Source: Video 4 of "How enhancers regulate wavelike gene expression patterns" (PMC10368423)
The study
The authors look for enhancers of genes that pattern the anterior-posterior axis of the early beetle embryo, using open-chromatin mapping, and build an MS2-MCP reporter system to see enhancer activity in living embryos.

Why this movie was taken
To follow one candidate enhancer, runB, from the locus of the pair-rule gene runt. The embryo is at the blastoderm stage, from runB>MS2-yellow males crossed to aTub>MCP-mEmerald females. MCP-mEmerald carries a nuclear localization signal, so nuclei glow weakly and diffusely. When the reporter is transcribed, its MS2 RNA loops recruit MCP-mEmerald, so a bright dot in a nucleus marks a site of ongoing transcription. Single grey channel, one panel, posterior to the right. Unprocessed maximum projection of 41 confocal planes (63x objective). Eggs from a 3 h collection were aged 14 h at 24 °C; the methods give one stack every 3 min for about 6 h at 21 °C. No clock or scale bar is visible in the two frames checked, and the time between frames of this file is unsure.

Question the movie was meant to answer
Where along the anterior-posterior axis is the runB reporter transcribed, and does this change over time?

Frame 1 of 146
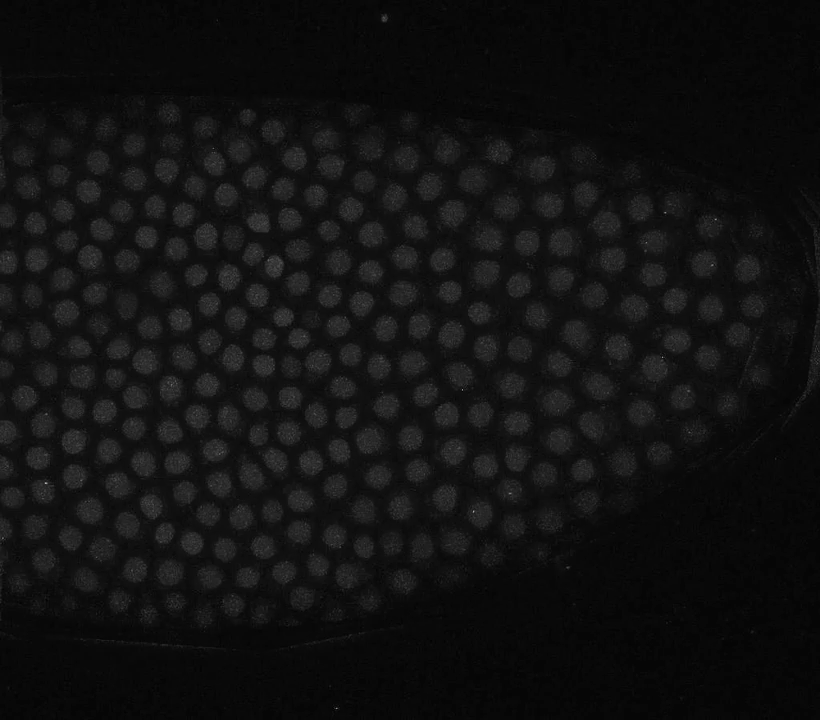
This is the posterior part of a Tribolium blastoderm, where nuclei lie in a single layer around the yolk. In this beetle, pair-rule genes such as runt, even-skipped and odd-skipped regulate one another. Other work shows their expression domains sweeping from posterior to anterior as waves that settle into stripes, with timing and speed linked to a posterior Caudal gradient. Enhancers must turn those inputs into transcription, and runB is a candidate for doing so at runt. Here it drives an MS2 reporter: polymerases on the gene carry nascent RNA loops that gather MCP-mEmerald into a dot at the locus. Dots therefore report ongoing transcription, without the lag of protein accumulation or the persistence of finished mRNA.

At the start, runB shows little or no organised activity. The nuclei are rounded, separate and filled with diffuse MCP, as expected in interphase, so the sensor is present and nuclear but mostly unbound. Only a few nuclei carry sharp points, scattered toward the posterior pole and along the flanks, with no stripe. Some may be early, sporadic transcription, but similar specks outside the embryo mean that single dots cannot be trusted yet. The test is whether dots appear in neighbouring nuclei as a band, and whether that band then moves.

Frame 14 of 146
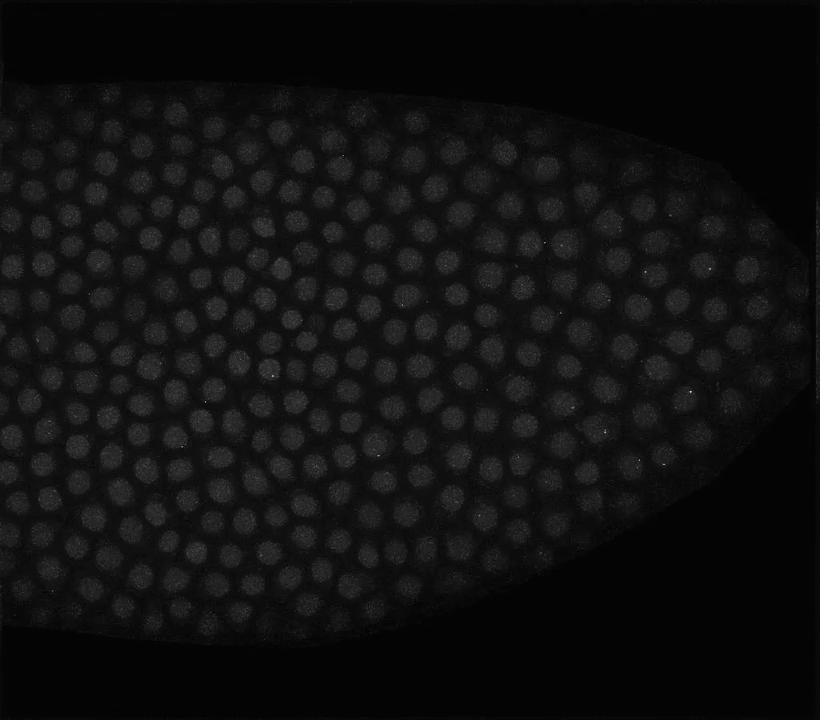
The posterior blastoderm is probably starting to transcribe the runB reporter, but only in scattered nuclei. Sharp MCP dots now mark a loose group of nuclei in the posterior third, more than at the start, and several stay with the same nuclei over successive time points. That persistence is what a locus reloaded with polymerases would give, and it makes these dots more credible than one-off specks. Farther anterior, isolated dots come and go without recruiting neighbours, so they could be brief bursts or noise.

The active nuclei are interspersed with silent ones and do not form a stripe. A likely reason is that posterior activators, perhaps including Caudal, are only just sufficient, so each locus fires by chance; this movie does not show those inputs. The nuclei stay rounded, keep their neighbours and do not divide, so the new dots are not a restart of transcription after a mitosis seen here. No wave is visible yet.

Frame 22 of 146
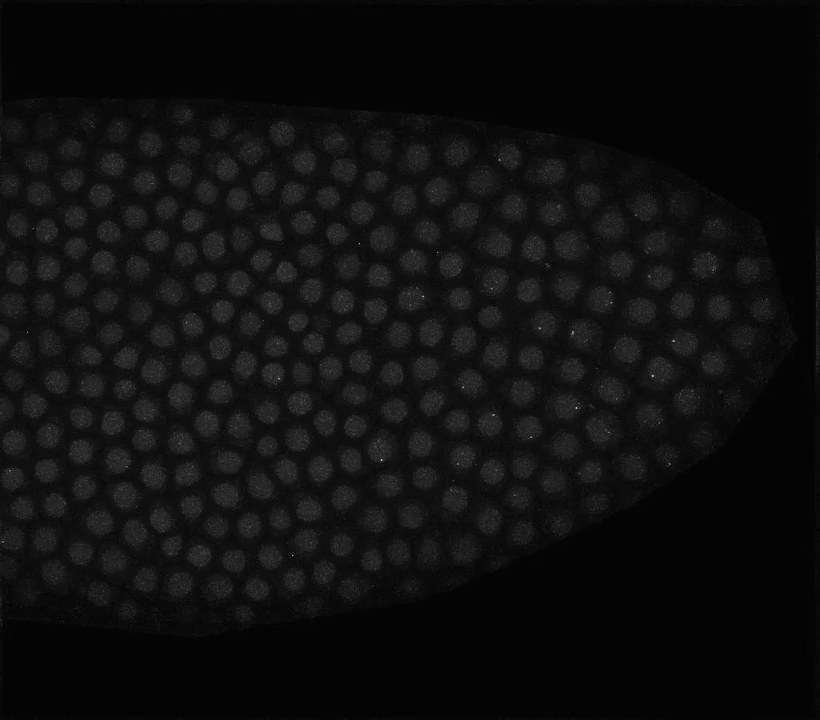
More posterior nuclei are transcribing the runB reporter, and the loosely active region now reaches somewhat farther anterior. Several nuclei that were silent have gained sharp MCP dots just in front of the pole and toward the middle of the visible blastoderm, while some earlier ones, including one near the pole, have dimmed or lost theirs. The nuclei hold their positions relative to their neighbours, so the change comes from loci switching on and off in place, not from active nuclei moving.

This turnover suits bursting, in which a locus is loaded with polymerases for a while and then falls quiet; a rising activator input would probably make bursts more frequent across the region. Silent nuclei still separate the active ones and neither edge is sharp, so this is a broad recruitment, not yet a stripe or wave. Two isolated nuclei well ahead of the others kept their dots throughout this interval, so not all anterior dots are fleeting.

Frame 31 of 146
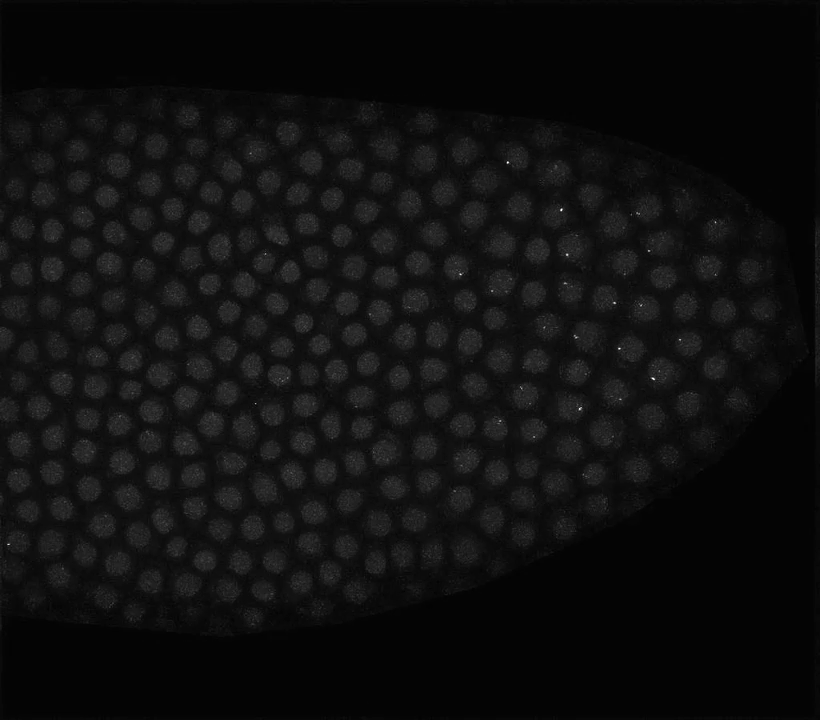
The runB reporter is now transcribed more strongly and in a more coherent domain, a broad, patchy band of nuclei a short way in front of the posterior pole. Neighbouring nuclei there carry MCP dots, many brighter than before, which suggests more nascent RNA per locus from stronger or longer bursts. Most nuclei at the pole itself show only weak dots or none.

Activity farther anterior has thinned. A mid-blastoderm nucleus kept its dot for part of the interval and then lost it, and another nearby dimmed and went out, so the forward spread I described in the last note did not hold. Nuclei kept their neighbours, so the band formed by loci switching on and off in place.

Probably the posterior activator input has risen where repressors are still weak, but this movie shows neither. Silent nuclei still interrupt the band, and its activity is building in place rather than clearly travelling, so this is an emerging domain, not yet a wave.

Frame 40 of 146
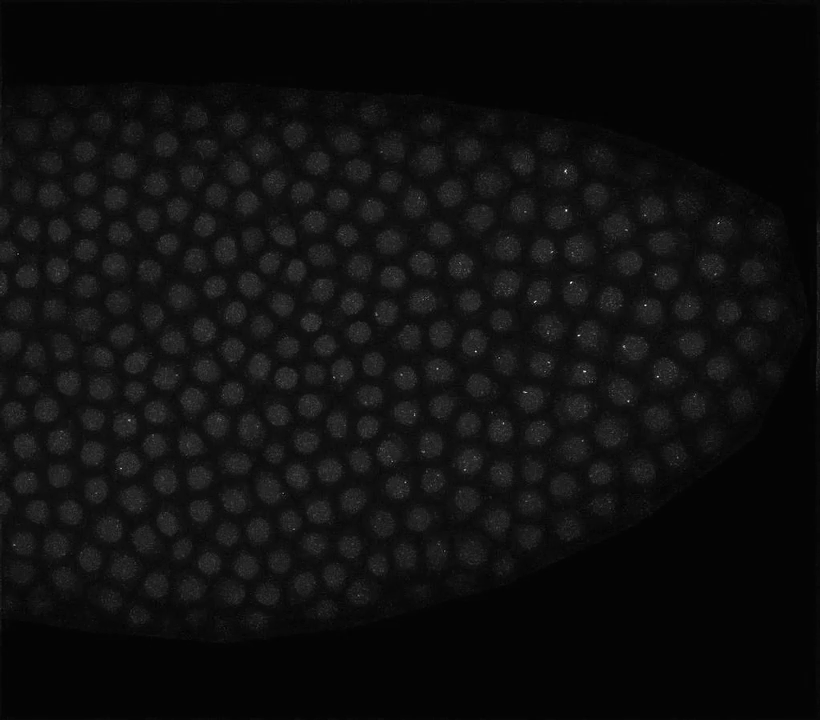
The domain of runB transcription is extending forward, the first hint in this movie of spread rather than build-up in place. Nuclei at the band's front and ahead of it, toward mid-blastoderm, have gained dots, mostly faint, more on one side and mainly in the later half. The band's core stays active and more nuclei fire overall.

The rear is not clearing with it. About nine nuclei that were active at the last note have dimmed or gone dark, but they are scattered through the band, only two of them near the pole, and about six of the rearmost active nuclei have kept their dots. That pattern suits loci pausing independently between bursts better than a repressor rising from the posterior.

Nuclei keep their neighbours and the whole field drifts slightly backward, so cells are not carrying the signal forward; loci are switching on ahead in place, probably because activator input now suffices farther from the pole, though this movie does not show one. The earlier forward spread did not hold, so the new front must persist and strengthen to count as a wave. A few nuclei much farther anterior also show new isolated dots, still possibly sporadic bursts.

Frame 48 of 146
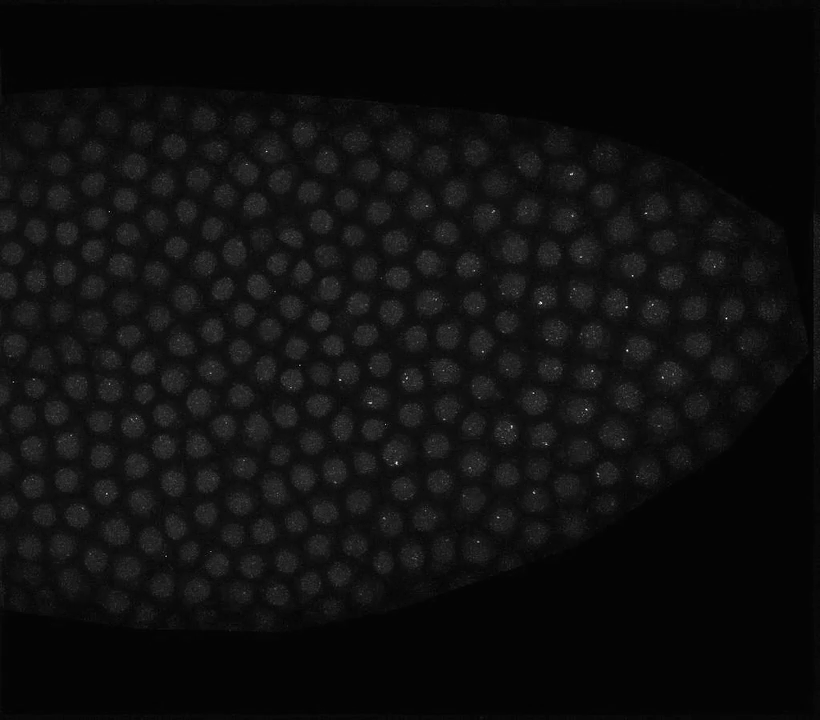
The domain of runB transcription is extending forward, but its rear is not clearing with it. Toward mid-blastoderm, mainly on the flank that led before, several nuclei now carry MCP dots, and at least two are much brighter than at the last note. The advancing front has therefore persisted and strengthened. Nuclei keep their neighbours and the field still drifts slightly backward, so these loci are switching on in place.

Within the earlier band, some bright loci have gone dark or faint, some only in the later half, while others nearby stayed bright throughout. Conversely, about half of the loci that had fallen silent at the last note have fired again, which shows that their silence was a pause between bursts and not shutdown. Behind them, scattered nuclei closer to the pole carry dots, some newly.

Activator input has probably become sufficient farther forward, while posterior repression, if it has begun, is still weak or uneven. The result is a broad, patchy domain, not yet a detached stripe. One far-anterior nucleus keeps its dot, but others around it remain sporadic.

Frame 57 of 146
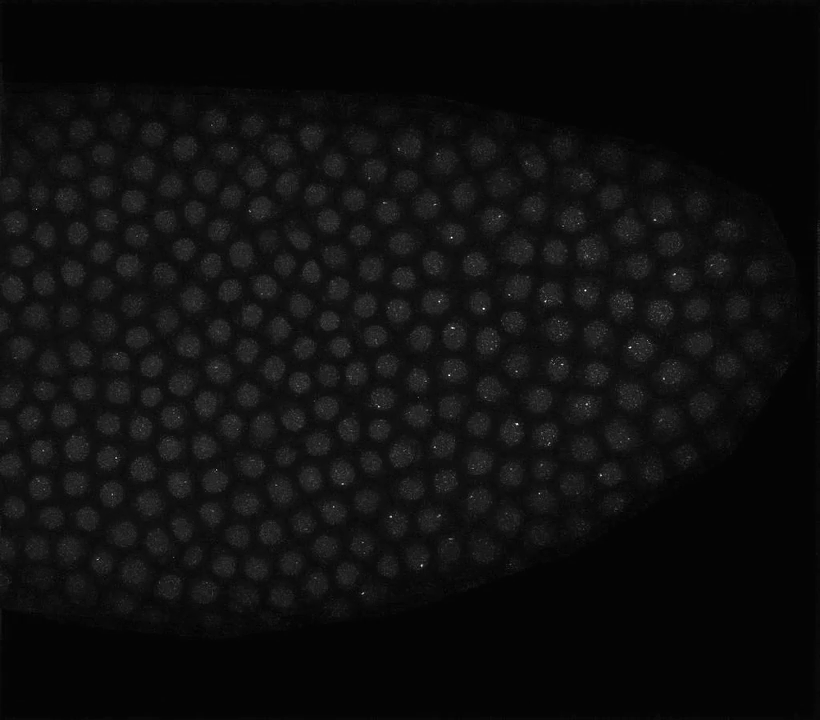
The front of the runB domain is holding through turnover of its loci and is now active across more of the embryo's width. On the flank that led before, the two brightest loci have dimmed or gone dark, so their strength was probably bursting rather than a lasting rise. Meanwhile a small cluster of midline nuclei near the front has gained strong MCP dots, and more nuclei farther out on both flanks carry dots. Together they hint at a loose transverse band with silent gaps.

Behind it, several loci, including some on the opposite flank, have faded, but others remain active and a few nearer the pole have newly switched on. The rear is therefore thinning unevenly, not clearing. Nuclei keep their neighbours, so these changes are regulatory. Activator input probably now suffices across the front, while any posterior repression is still patchy; neither is shown here. Far-anterior dots remain sparse, without a second stripe.

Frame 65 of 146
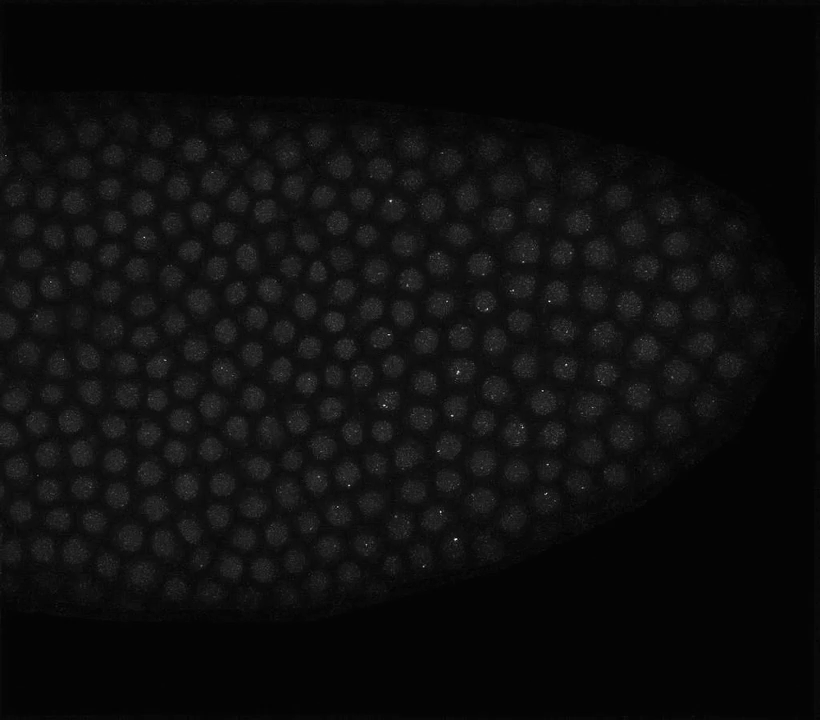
The posterior nuclei are now shutting off runB transcription, so the domain is beginning to resolve into a band detached from the pole. Most of the nuclei nearest the pole that carried bright MCP dots at the last note have gone dark or faint, and at least one held its dot until about halfway. Pole nuclei are also somewhat dimmer overall, so faint dots there could be missed.

Ahead of them the band stays active across the midline and both flanks. One midline locus has kept a strong dot, and a few nuclei just anterior to it have brightened, so the front has crept forward by about one nucleus while the rear retreated further. Nuclei keep their neighbours, so this is switching in place.

Loss across a group of neighbours is harder to explain by independent bursting. It probably reflects rising repression or falling activation at the pole; neither is visible. Some loci behind the band still fire weakly, and anterior dots remain isolated, so the clearing must persist.

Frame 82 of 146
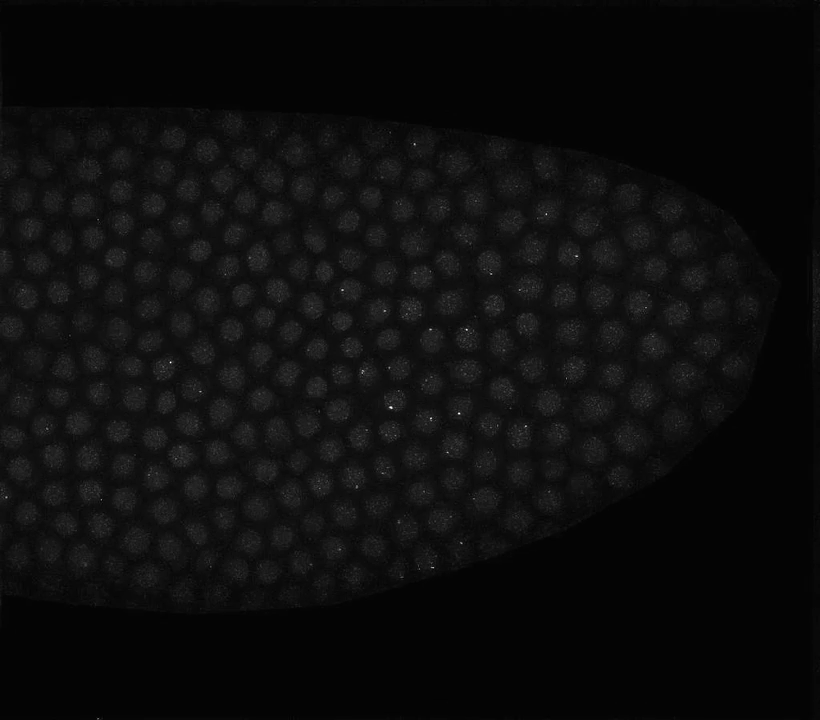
The clearing behind the runB domain has persisted, so the domain is now closer to a band detached from the pole. Several nuclei just behind it that still carried MCP dots at the last note, near the midline and on one flank, have gone dark or faint. On the opposite flank a few loci still fire, leaving the rear edge ragged.

At the front, the band has gained ground near the midline. One strong locus there kept its dot throughout, a nucleus close behind it brightened early and held, and a few nuclei one or two rows ahead have newly switched on, some only at the end. One flank has weakened instead, so the advance is not uniform. The nuclei keep their neighbours; this is switching in place.

Loss behind with gain ahead now fits a travelling wave better than bursting alone, probably with repression spreading forward from the posterior, though neither repressor nor activator is visible. Farther anterior, one nucleus has brightened and another nearby shows a dot, too few to call a second stripe.

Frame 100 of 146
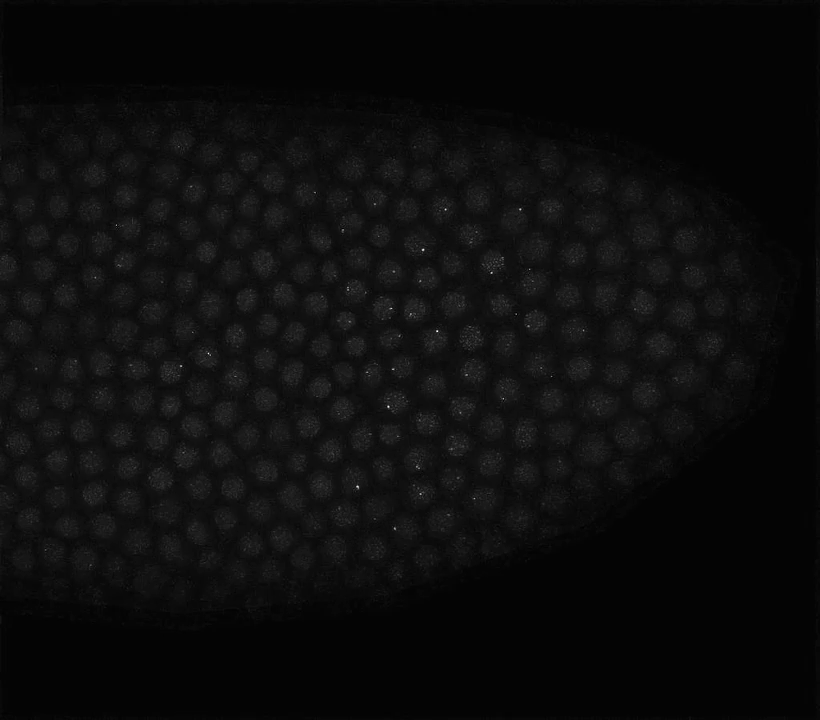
The runB domain has become a fuller transverse band, mainly because a flank with few dots at the last note has been recruited. Several nuclei there now carry MCP dots. Two of the brightest lit early in the interval and held, so sustained or repeated transcription fits better than one-off bursts. Near the midline, one front locus kept its dot, while another flared late and has already weakened, so bursting continues within the band.

The rear has cleared further: on the opposite side of the midline, strong loci stayed bright into mid-interval and then went dark, and a few others nearer the pole also faded. Faint stragglers keep the edge ragged, and dimmer nuclei at the pole and margins could hide weak dots. Nuclei neither divide nor change neighbours, so the domain's centre has moved forward by only about a row through switching in place. This supports a slow wave, probably with repression following behind.

Far anterior, one locus remained active on and off and an adjacent nucleus has brightened, with scattered weak dots nearby: a possible second domain, not yet a stripe.

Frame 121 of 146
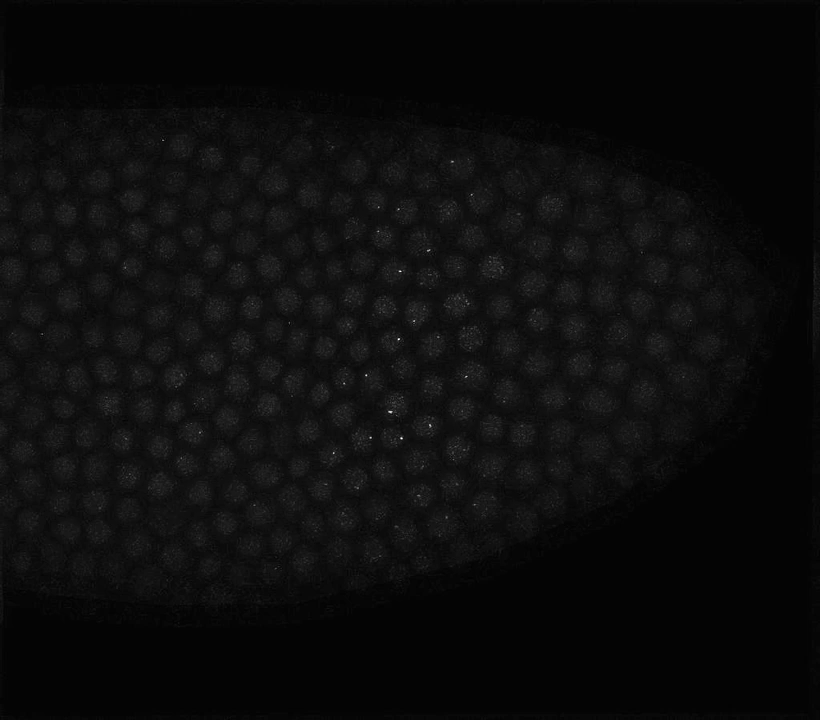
The runB domain is narrowing into something close to a stripe, mainly because its rear is catching up with a front that has almost stopped. Most scattered loci behind the band have gone dark. One rear nucleus near the midline flared in mid-interval, then faded, so shutdown still runs through bursts.

Active nuclei now form a band a few nuclei deep, running slightly obliquely across the embryo. Several midline loci still carry strong MCP dots. Beside them, one front nucleus lit early and held while neighbours joined, so their clustered firing is probably shared regulation. Farther out on that flank, a bright locus lasted into mid-interval before fading.

Other work on Tribolium describes pair-rule waves that move anteriorly and freeze into stripes (PMC4199486). This fits, probably with repression tightening behind while activation stays limited ahead; neither is visible. Nuclei keep their neighbours despite slight drift.

Far anteriorly, the earlier pair faded but other nuclei in the same region flared, so activity there turned over without disappearing. Two to three rows of almost silent nuclei separate it from the band. It is a sparse group of bursting loci, not a stripe, but too concentrated in one region to be random specks.

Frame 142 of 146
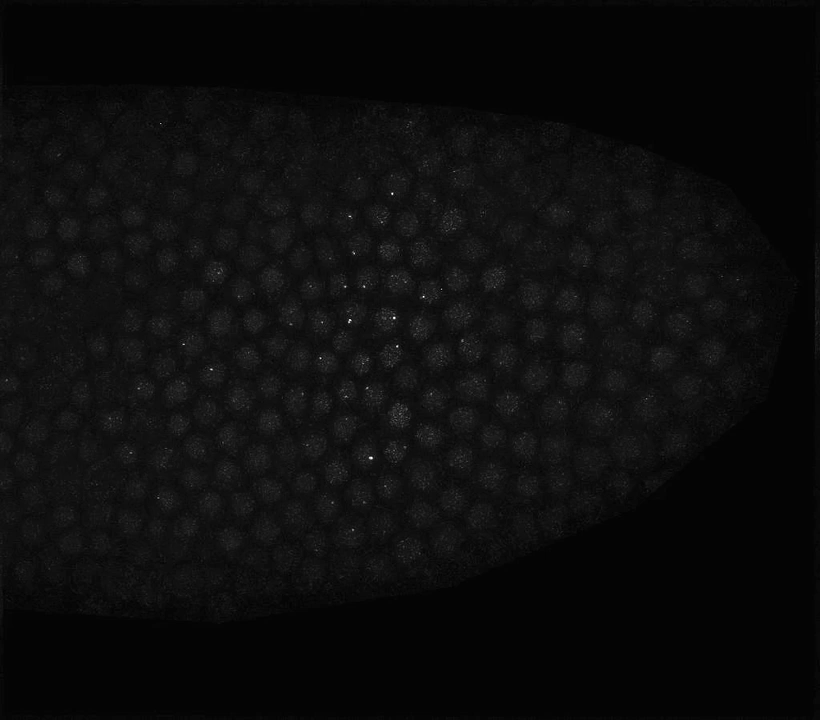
The runB domain has moved forward again by about one to two nuclei near the midline, with its rear switching off as new loci fire at the front. Several loci along the rear edge have gone dark, and the strongest midline locus stayed bright until mid-interval and then shut off, although its nucleus is still easy to see. Meanwhile, a cluster of nuclei just ahead gained MCP dots, mostly in the later half. One locus inside the band kept firing, and another flared only at the end, so bursting continues.

Nuclei in this region shift slightly sideways together but keep their neighbours, so transcription is again moving through stationary neighbourhoods. The front barely moved over the previous interval and has now advanced again, so it travels in slow, uneven steps, probably with repression following from behind and activation reaching new nuclei; neither is visible.

Farther anterior, several nuclei in the region active before have fired again, most of them different ones. They remain separated from the band by a nearly silent gap and do not line up as a stripe. Patches of anterior and flank nuclei have dimmed, so weak dots there could be missed.

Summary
In each nucleus, transcription factors acting on runB determine how often its MS2 reporter fires; nascent RNA gathers MCP into a dot. I give times as frames because the interval is uncertain: each image is held for four or five frames, so the file has only 34 time points. Dots were sparse at frame 1, recruited in scattered posterior nuclei by frames 14–22, and formed a patchy domain short of the pole by frame 31. From frames 40–57 the front spread to mid-blastoderm while rear loci kept bursting, and most nuclei were active around frames 52–56. From frame 65 the most posterior nuclei fell silent together; by frame 82 a band was separating from the pole. It filled across the embryo by frame 100, narrowed by frame 121 with its front nearly still, and advanced again by frame 142. Its centre ended about six or seven nuclear spacings ahead of its frame 31 position, measured relative to the nuclei. The nuclei drifted about one to two spacings the opposite way over the movie, nearly all kept their neighbours, and no divisions were seen, so loci switched on ahead and off behind in place. Activation probably spread forward, followed by repression, but neither input is visible. Individual loci burst throughout.

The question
The runB reporter is transcribed first in the posterior blastoderm, then in a band that moves anteriorly and narrows toward a stripe near mid-field. The movie answers both where and whether this changes clearly at the level of the domain. Frame 31 shows the posterior domain, frame 57 its extension, frame 82 the rear clearing, and frame 142 the displaced band with an almost silent pole. There is also weak activity farther anterior: from about frame 70, half of the nuclei in one region fired at least once, while very few did in the gap between it and the band. These nuclei never fired together as a stripe. The movie answers only partly on precise edges and speed: bursts roughen the boundaries, the interval is unsure, and dim nuclei could hide weak dots. The cause of the wave is not shown.

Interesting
1. Some nuclei in or just behind the band have brighter, granular MCP without a strong dot (frame 142). Among central nuclei lacking a dot then, those that fired recently are modestly brighter, although they were not brighter at the start. They might retain released reporter RNA, giving a short record of recent transcription. Low to moderate confidence, because the link weakens when each nucleus is compared with its own earlier brightness, and depth also affects brightness. Test: compare nuclear MCP with each nucleus's dot history, alongside reporter-free embryos and single-molecule FISH for yellow.

2. A few nuclei carry two close dots (frames 31 and 142), barely separable. With the reporter coming only from the father, these could be replicated sister loci firing separately. Low confidence; locus movement during a stack or multiple insertions could mimic this. Test: inspect single planes, map insertions, and label DNA replication.

3. The pole stays largely silent after clearing, with no second posterior domain by frame 142. RunB may drive only one wave, or the next may come later: even-skipped cycles in this blastoderm take about 3 h at 23–24 °C (PMC4199486), and 34 images at 3 min would cover only about 100 min. Moderate confidence in the silence, because pole nuclei lose about half their brightness over the movie; low in its cause. Test: image longer alongside endogenous runt transcription, and disrupt candidate repressors.

